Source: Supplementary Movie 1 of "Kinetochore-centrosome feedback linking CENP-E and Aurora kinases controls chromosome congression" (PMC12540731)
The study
The authors vary centriole number and the activity of CENP-E, a kinetochore motor protein, in dividing human cells, and follow congression, the movement of chromosomes to the spindle equator.

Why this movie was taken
It compares live mitotic RPE-1 cells expressing CENP-A-GFP (kinetochores) and centrin1-GFP (centrioles). All were treated for 2 days with a Plk4 inhibitor, which blocks centriole duplication. Labels such as 1:0 give the number of centrioles at each of the two spindle poles. Left panels: CENP-E inhibited by a drug from 3 h before imaging (top 1:0, bottom 0:0). Right panels: CENP-E depleted by siRNA for 48 h (top 1:0, bottom 1:1). There is no untreated control panel. Colour encodes depth (16-colour table), not different proteins. The printed clock runs from 00:00 to 44:00, apparently min:s. Scale bars 5 µm, drawn at different lengths, so magnification differs between panels. Some panels are black by the end, presumably because those recordings have finished.

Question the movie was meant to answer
When CENP-E is perturbed, how do chromosomes behave over time around poles with different centriole numbers?

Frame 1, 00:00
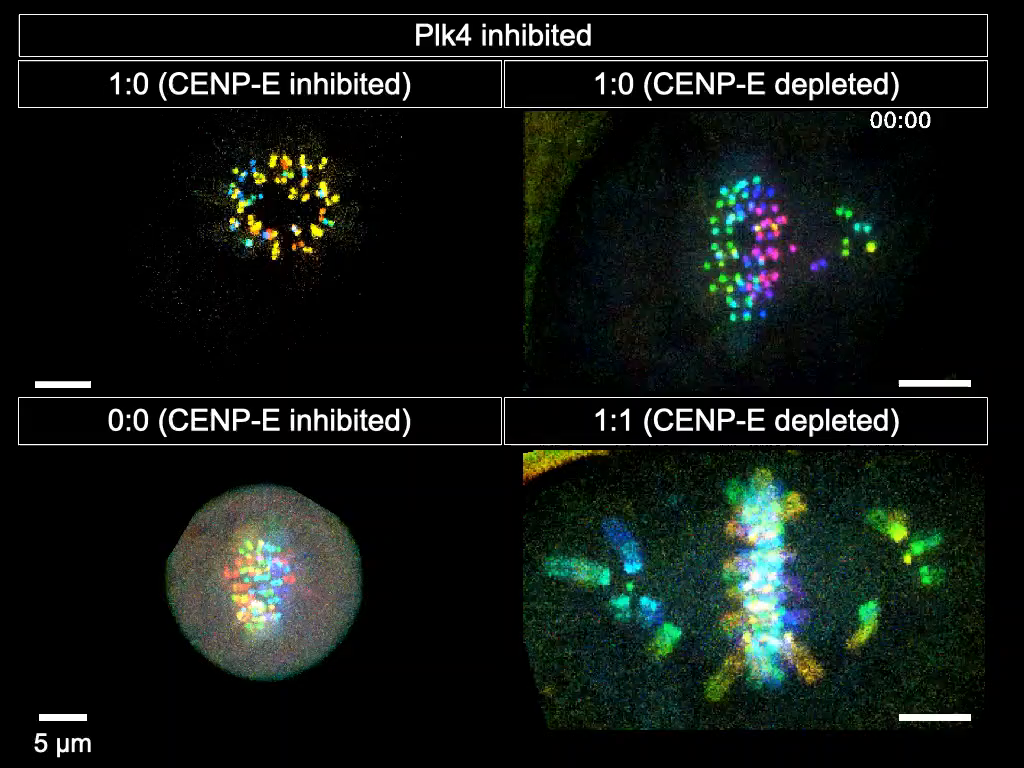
These are human RPE-1 cells in mitosis, where a bipolar microtubule spindle must gather every chromosome at its equator. CENP-A-GFP marks kinetochores, the chromosomal attachment sites, and centrin1-GFP marks centrioles, which organise the centrosomes at the poles. In other work, dynein draws early-captured chromosomes poleward, and the plus-end motor CENP-E helps bring polar ones to the equator as sister kinetochores become bi-oriented. Plk4 inhibition has left poles with one centriole or none, so the experiment asks whether the need for CENP-E depends on what sits at the pole.

Already most chromosomes have congressed, and the stragglers differ between cells. In the 1:1 depleted cell, a dense plate coexists with chromosomes clustered around both poles, many with arms splayed outward (something also reveals chromatin here, probably a DNA dye) around small spots that are likely centrioles. In the 1:0 depleted cell, several kinetochore pairs remain on one side only, around a bright spot that is probably the single centriole. The 0:0 inhibited cell holds its kinetochores in a compact plate with no obvious polar group. The 1:0 inhibited cell shows a kinetochore ring, either a hollow prometaphase arrangement or a plate seen along the spindle axis, so its polar chromosomes cannot be judged yet.

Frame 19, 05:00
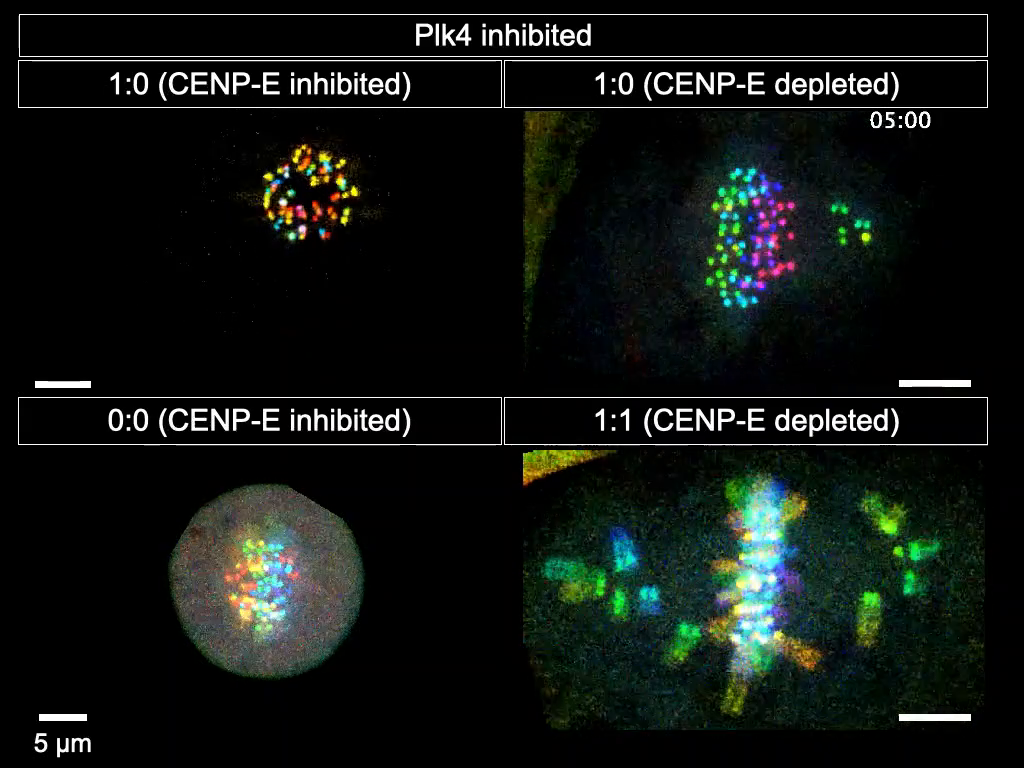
Congression continues without normal CENP-E levels, but selectively. In the 1:0 depleted cell, the kinetochore pair lying between the centriole-bearing pole and the plate moves about 2 µm equatorward and joins the plate's edge by 05:00, while three pairs stay on the pole side, two within about 2 µm of the probable centriole and one nearer 3 µm from it. The outer pair had probably already begun forming end-on attachments to both poles, allowing kinetochore-microtubule forces, perhaps helped by chromokinesins pushing on its arms, to finish the journey. Residual CENP-E after siRNA could also contribute.

In the 1:1 cell, one chromosome outside the left-hand cluster is already on its way: its kinetochores lead and its arms trail as it closes from about 6.4 to 4.6 µm from the plate's middle. The chromosomes closer to the centrioles pivot and shift without net progress, consistent with attachments that hold them near the pole without bi-orientation. The 0:0 inhibited cell keeps its compact plate, with no chromosome visibly lost toward a pole, so maintaining alignment does not seem to need CENP-E activity here. The 1:0 inhibited cell's ring tightens slightly and spans more depths, probably through spindle tilt or continued congression; its polar chromosomes remain unclear.

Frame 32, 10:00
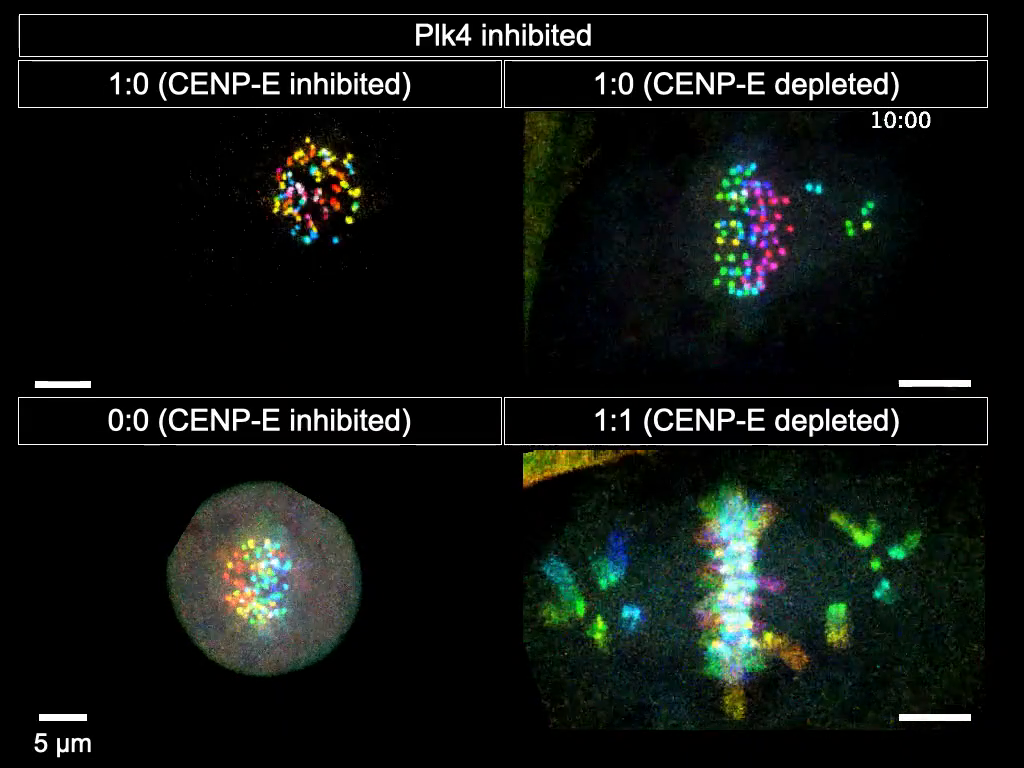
Chromosomes that lie some way from a centriole go on to congress with CENP-E depleted, while those beside a centriole stay put. In the 1:1 cell, the advancing chromosome covers another 2.5 µm or so and merges with the plate's edge by about 09:00, its kinetochore end leading and arms trailing. That orientation points to force at the kinetochore, probably through end-on attachments, more than to arm pushing.

In the 1:0 cell, the pair that sat nearly 3 µm from the probable centriole, not one of the two beside it, sets off after 05:00 and travels roughly 1.7 µm equatorward without reaching the plate. Its sister kinetochores had lain along the spindle axis since 00:00, so it may have been bi-oriented before it moved; in other work on RPE-1 cells, nearly all polar pairs were bi-oriented once about 2.5 µm from the centrosome [PMC12540835]. Axis alignment alone is not enough, because one of the two pairs beside the centriole was also aligned in this projection at 00:00 and remains there. Leaving the pole therefore looks like the slow step.

The 0:0 inhibited cell maintains alignment. The 1:0 inhibited cell's ring partly fills in, which tilt could explain.

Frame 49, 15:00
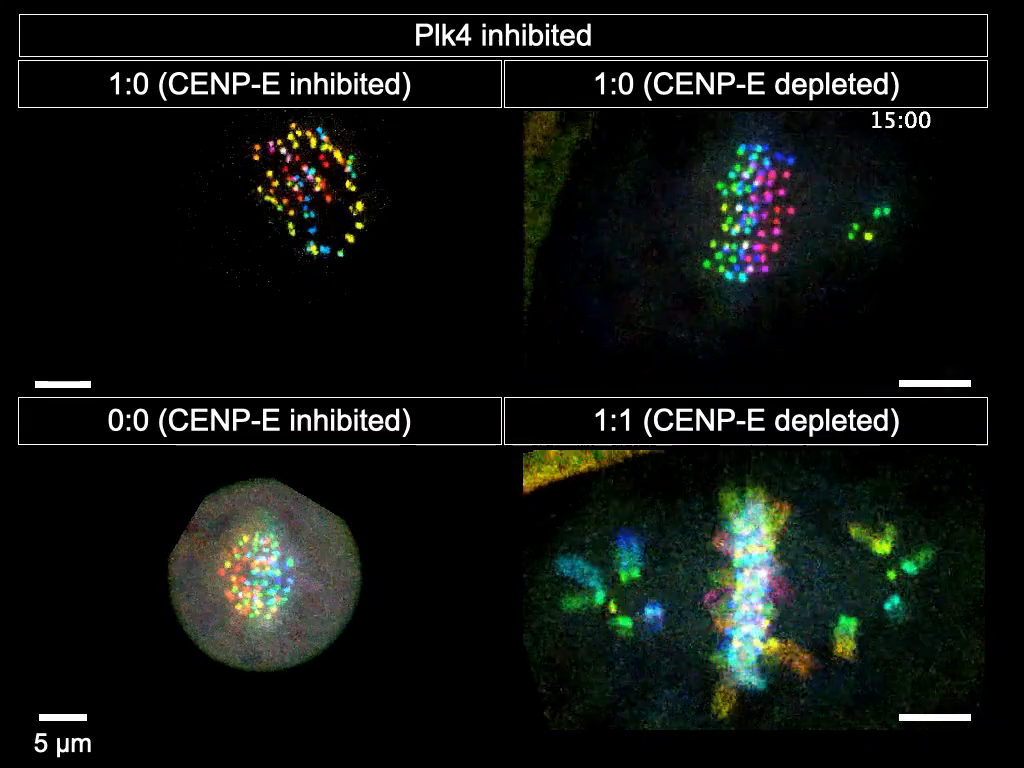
The third polar chromosome in the 1:0 depleted cell completes its escape, so leaving the pole and crossing to the equator can both happen despite CENP-E depletion. Its kinetochore pair draws level with the outermost plate kinetochores by about 13:00 and lies at the plate's edge by 15:00, having covered about 2 µm since 10:00 with its sisters along the spindle axis, as expected of a bi-oriented pair. At about 0.4 µm/min the trip is steady but slow. The two pairs beside the probable centriole shift but do not leave, so escape is occurring one chromosome at a time, perhaps as each happens to gain a correct attachment.

In the 1:1 cell, chromosomes around both poles pivot and change depth, but those apparent displacements largely follow drift and rocking of the whole spindle, and none joins the plate. Their attachments probably still hold them near the centrioles.

The 0:0 inhibited cell keeps its alignment. The 1:0 inhibited cell's kinetochores spread from about 8 to 12 µm between 11:00 and 15:00, reversing the earlier tightening. A flat ring cannot lengthen beyond its own 9 µm width by tilting, so the array must be deep along the viewing axis: either uncongressed chromosomes lay above or below the ring and are now seen from the side, or sister groups are separating obliquely. The view does not decide between them.

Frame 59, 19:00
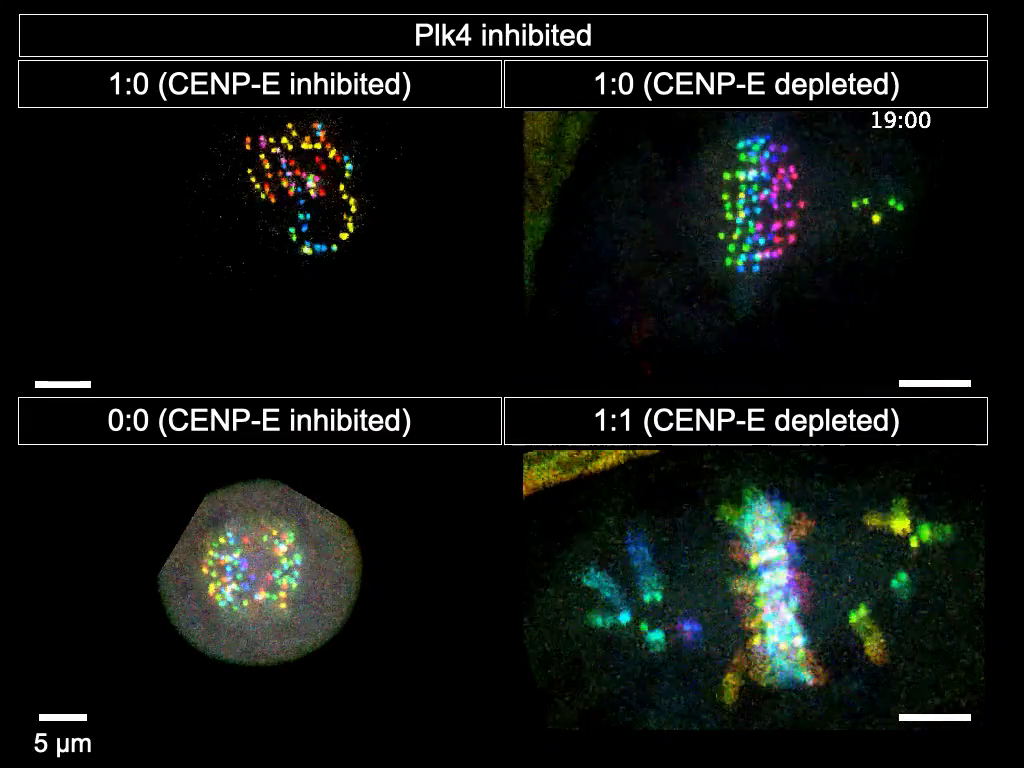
The 0:0 inhibited cell most likely enters anaphase, so its spindle checkpoint has apparently been satisfied despite CENP-E inhibition and the absence of centrioles. Its kinetochores loosen by about 17:00, a gap opens through the middle by 18:00, and two facing groups lie roughly 5.5–6 µm apart by 19:00. Separase cleaving cohesin, with kinetochore fibres then pulling sisters apart, would explain this. A few kinetochores still lie between the groups, either lagging or overlapping in the oblique view.

Both depleted cells keep their plates together, as expected if unattached polar kinetochores sustain the checkpoint. In the 1:1 cell, another chromosome appears to start congressing: the one on the plate side of the right-hand pole moves from about 6.3 to 4.9 µm from the plate's middle and from 4.7 to 6.4 µm from its centriole, while its arms swing round to trail behind the kinetochores. That is more than the tilting spindle explains, though it does not arrive; the chromosomes nearer the centrioles mostly move with the spindle. In the 1:0 cell the last two pairs come to lie on opposite sides of the probable centriole without advancing on the plate, and the plate-side pair turns its sisters from across the spindle axis to along it.

The 1:0 inhibited cell holds its 12 µm open oval with no clean gap, so oblique sister separation and a tilted, incompletely congressed array both remain possible.

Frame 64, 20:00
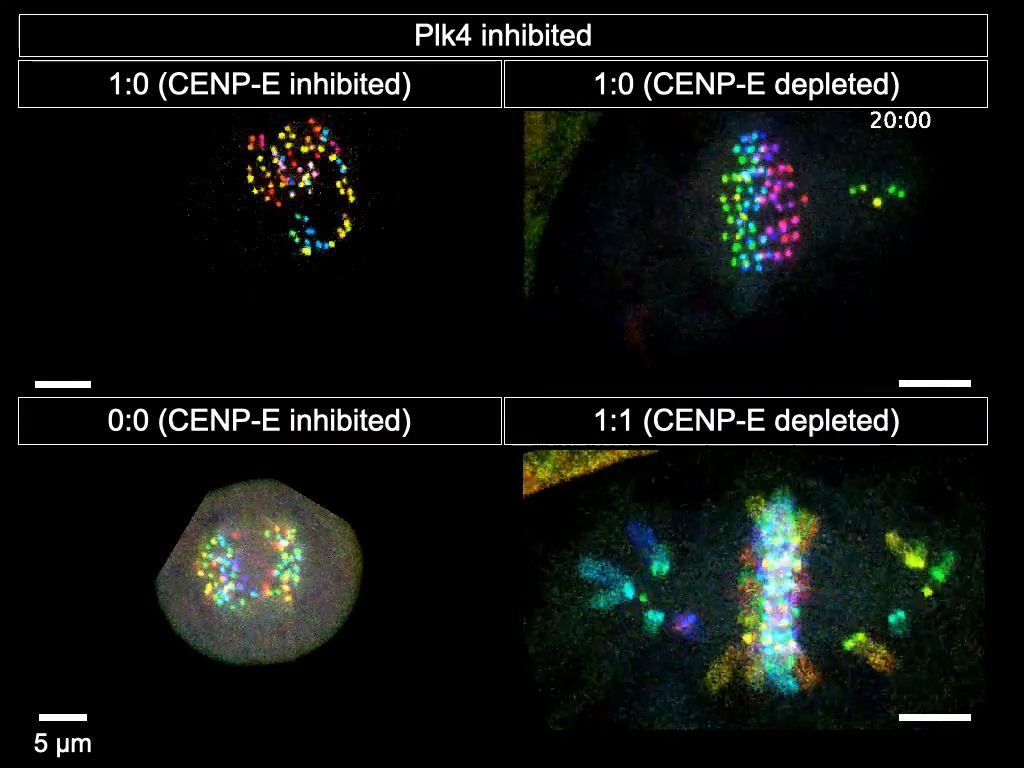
The 1:1 depleted cell rotates its whole spindle back from the tilt it had reached at 19:00, its plate turning by about 10° and its pole-to-pole axis by about 16°, without delivering another chromosome to the equator. Astral microtubules pulled by cortical dynein probably provide the torque, and because the polar chromosomes follow the turn, they are evidently tethered to the spindle. The chromosome advancing from the right-hand pole swings its arms farther outward, so its kinetochores now clearly lead toward the plate, as in the earlier escapee. It makes no further headway in this minute, staying about 5 µm from the plate's middle, but it is still about 6 µm from its centriole, so the ground it gained earlier is kept.

In the 0:0 inhibited cell, anaphase progresses: the facing kinetochore groups separate further, to about 7 µm, and the gap clears except along one side, where a few kinetochores still bridge or overlap.

The 1:0 depleted cell's two pairs shift sideways with the probable centriole, keeping their distance from the plate, so they remain pole-bound. The 1:0 inhibited cell is essentially unchanged.

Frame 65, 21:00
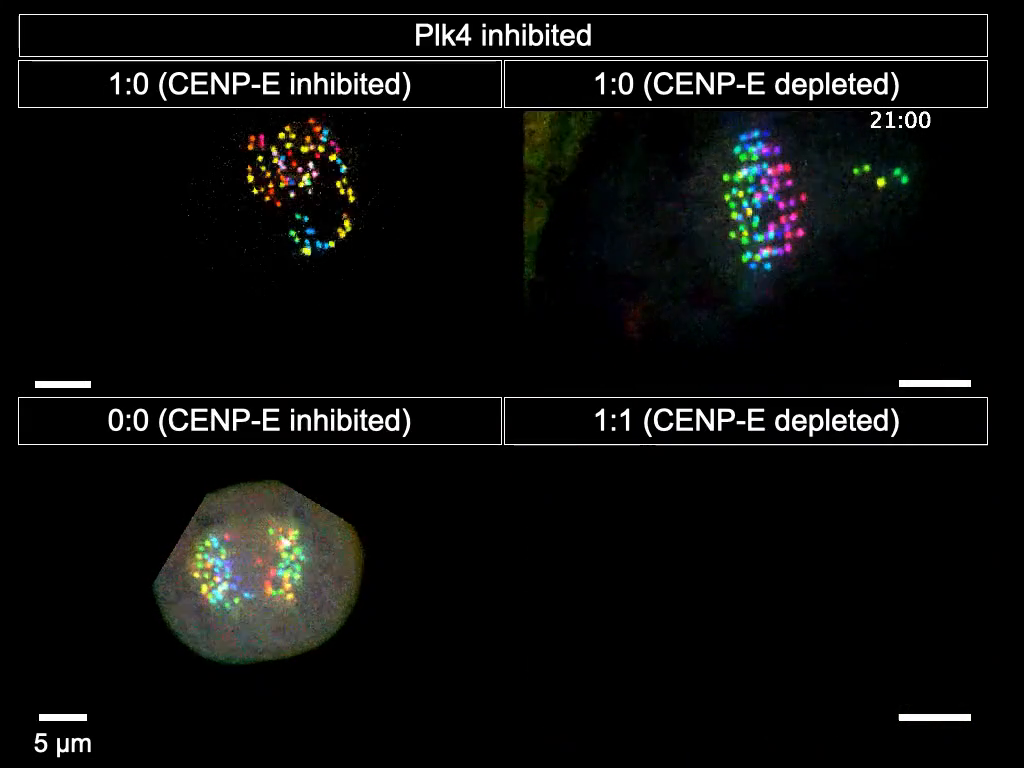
The 0:0 inhibited cell continues anaphase, its sister groups now roughly 7.5 µm apart. Shortening kinetochore fibres and spindle elongation could both contribute, and these frames do not separate them. The gap between the groups is clearer, so some kinetochores that seemed to bridge it were probably trailing their group or overlapping it in the oblique view. One or two still sit between the groups and could be true laggards.

The 1:0 depleted cell swings its centriole-bearing pole sideways by about 1.3 µm, and both polar pairs travel with it while the plate tilts slightly. This looks like spindle rotation, with the pairs still pole-bound and no nearer the equator.

The 1:1 recording ends with chromosomes uncongressed at both poles, so whether the reoriented one would have escaped is unknown. The 1:0 inhibited cell's kinetochores look almost identical to a minute ago, possibly a held frame, so they add no evidence.

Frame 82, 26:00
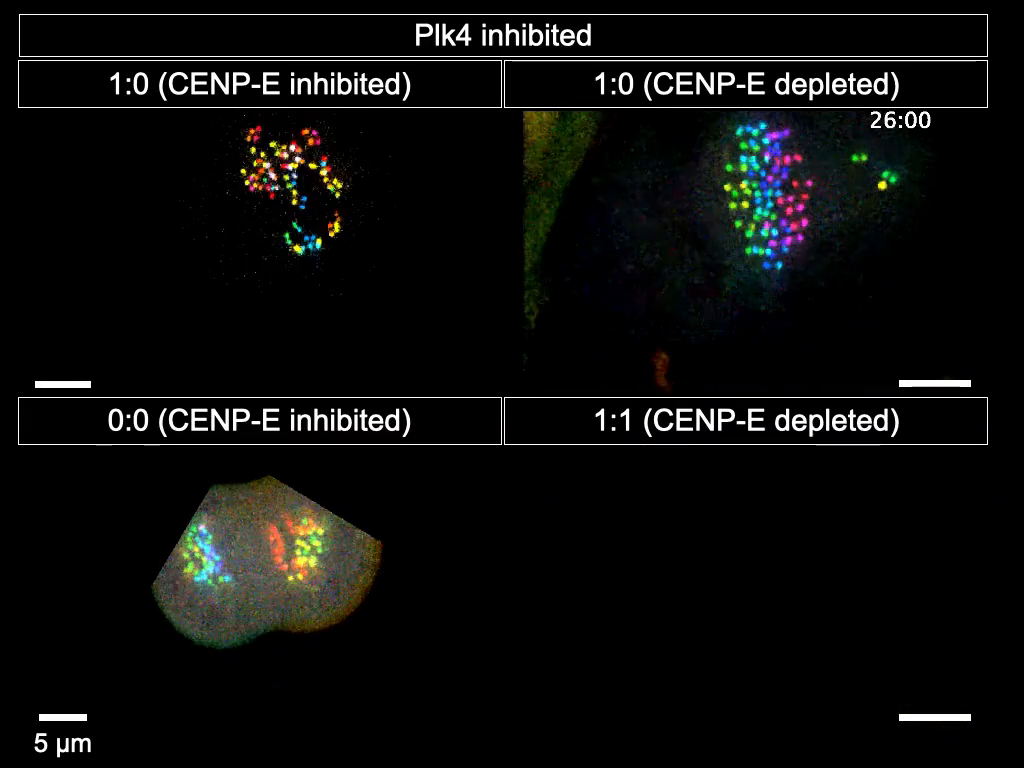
The 0:0 inhibited cell progresses from late anaphase into cytokinesis, so cleavage can be positioned without centrioles and with CENP-E inhibited. Its sister groups move from about 7 to 10 µm apart as the cell lengthens, which fits spindle elongation by midzone sliding and perhaps cortical pulling. By 25:00 one flank indents between the groups, probably where midzone signals have activated RhoA and an actomyosin ring. The kinetochores I called possible laggards now form a row at one depth, travelling with one group, so most were probably the edge of a tilted disc.

The 1:0 depleted cell keeps its plate and its two uncongressed pairs, which now part company. The far-side pair closes from about 1.5 to 0.7 µm from the probable centriole. The other, its sisters along the spindle axis, moves from about 1.7 to 2.5 µm away from it, mostly sideways, gaining little on the plate. In other work, nearly all polar pairs at that distance from the centrosome were bi-oriented [PMC12540835], so this one may be starting to escape, but it has not arrived.

The 1:0 inhibited cell's oval breaks into uneven clusters around a gap; rotation or chromosome rearrangement could explain this, but there is no clear anaphase.

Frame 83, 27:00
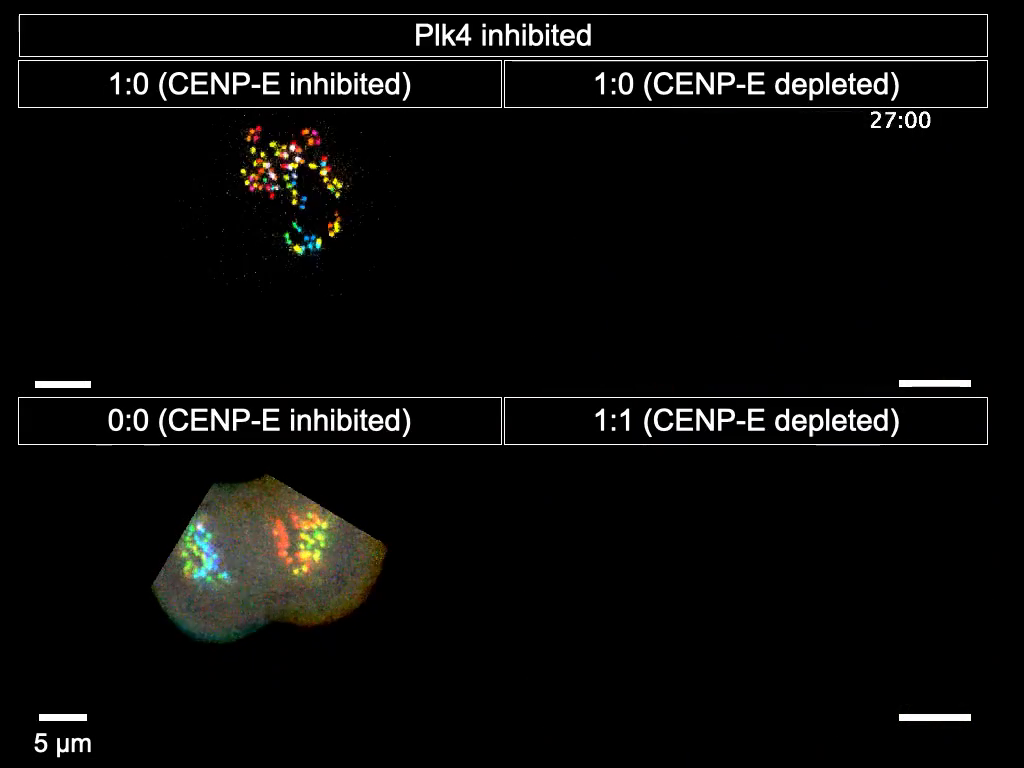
The 0:0 inhibited cell continues cytokinesis. Its cleavage furrow deepens slightly on the visible flank, and the sister groups move only about half a micrometre farther apart, to between 10 and 11 µm, as one end of the cell extends. Separation has therefore slowed from its early anaphase pace of about 1 µm/min, while the actomyosin ring is probably continuing to constrict at the spindle midzone. The opposite flank is cropped, so this view cannot show whether ingression is symmetric.

The 1:0 depleted recording ends with two chromosomes still uncongressed on the side of the probable centriole and the plate not yet in anaphase. In that cell two outlying chromosomes reached the plate, the first by 05:00 and the second between 13:00 and 15:00, and none followed in the remaining 11 min or so of images. CENP-E depletion therefore permits congression of chromosomes that were already some way from the centriole, while the two that began beside it never arrived; whether they would have done so later is unknown. How much the loss of CENP-E delays them cannot be judged without a control.

The 1:0 inhibited cell's kinetochores have not visibly rearranged, possibly because its frame is held, so they add no new evidence.

